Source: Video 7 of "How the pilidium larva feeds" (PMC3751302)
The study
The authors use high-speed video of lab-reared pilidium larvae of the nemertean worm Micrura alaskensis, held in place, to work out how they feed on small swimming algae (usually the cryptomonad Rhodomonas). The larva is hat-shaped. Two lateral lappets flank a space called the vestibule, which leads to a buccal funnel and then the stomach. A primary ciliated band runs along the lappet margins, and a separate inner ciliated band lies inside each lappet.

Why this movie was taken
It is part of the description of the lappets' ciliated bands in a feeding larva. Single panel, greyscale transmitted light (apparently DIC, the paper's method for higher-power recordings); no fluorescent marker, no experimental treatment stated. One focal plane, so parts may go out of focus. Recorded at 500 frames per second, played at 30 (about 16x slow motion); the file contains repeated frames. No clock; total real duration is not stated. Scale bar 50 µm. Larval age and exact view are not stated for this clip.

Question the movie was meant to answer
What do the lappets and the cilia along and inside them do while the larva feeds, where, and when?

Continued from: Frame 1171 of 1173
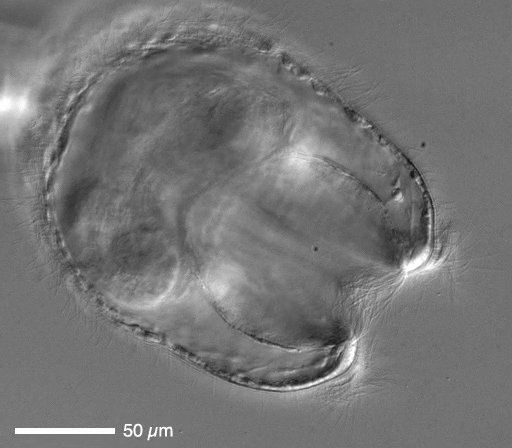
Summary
The larva's lappets form a movable feeding chamber, and two sets of cilia at their margins behave differently. Times assume 500 unrepeated frames per second (about 2.3 s in all) and are shorter if frames repeat. The margins began about 50 µm apart, with the inner cilia still. An alga sped up beside the lower lappet, then nearly stopped about 25 µm from its margin. Just after frame 81 (0.16 s) that lappet swung outward; the gap reached about 75 µm by frame 109 and 85 µm by frame 136 (0.27 s). The alga was swept inward at up to about 2 mm/s, probably by suction, and faded near the vestibule's inner end. Hollowing of the outer wall suggests muscle contraction. The lappets returned about half as fast, by frame 259 (0.52 s). During the swing, the upper lappet's inner cilia began sweeping outward; the lower lappet's joined only after about frame 260. They stopped at about frames 650–700 (1.3–1.4 s) but stayed raised as a curtain, folded away at about 820–850, and rose again from about 893 without beating. The outer, primary band beat throughout. Later algae passed without causing a large opening.

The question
This movie answers much of it. Lappets: frames 83–136 show them spreading, mainly the one the alga came over, and frames 139–259 show the return; afterwards they only lean and bend slowly. Primary band: its outer fans beat all through, and algae accelerate beside the lower margin (297–353, 710–760, 937–973), fitting a current it drives. Inner band: cilia rooted at the inner edge of each margin are folded or still before the capture, beat outward from about frame 95 on the side opposite the prey and later on the entry side, then arrest, fold and rise again. Their identity as the inner band is inferred from position, from the outward beat reported for it during prey capture (PMC5655816) and from the same raised and flat postures in companion recordings. Prey contact with cilia and ingestion are not shown, and one capture-like event cannot establish what triggers the swing.

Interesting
1. The inner band has separate states: folded, beating outward, and raised but still (about 700–820 and after 960). It rises and folds while the gap hardly changes. I am fairly sure of these states, but unsure of their function; the outward beat might keep prey from escaping and the still curtain might act as a screen. Tracking beads and prey while imaging both bands in several focal planes would test it.

2. The inner band started on the lappet opposite the prey and lagged by about 0.3 s on the entry side, so control seems local. The order is clear here, though in one event. Touching one margin with a fine probe while filming both bands, or calcium imaging, could show how the signal spreads.

3. The larva opened widely when an alga almost stopped about 25 µm from a margin, but not for one passing about 35–48 µm away (736–871). A thin, straight cilium on the lower margin kept still amid the beating ones for much of the movie and might be a sensor. Confidence in that role is low. Presenting algae and inert beads at controlled distances would separate touch, flow and chemical cues.

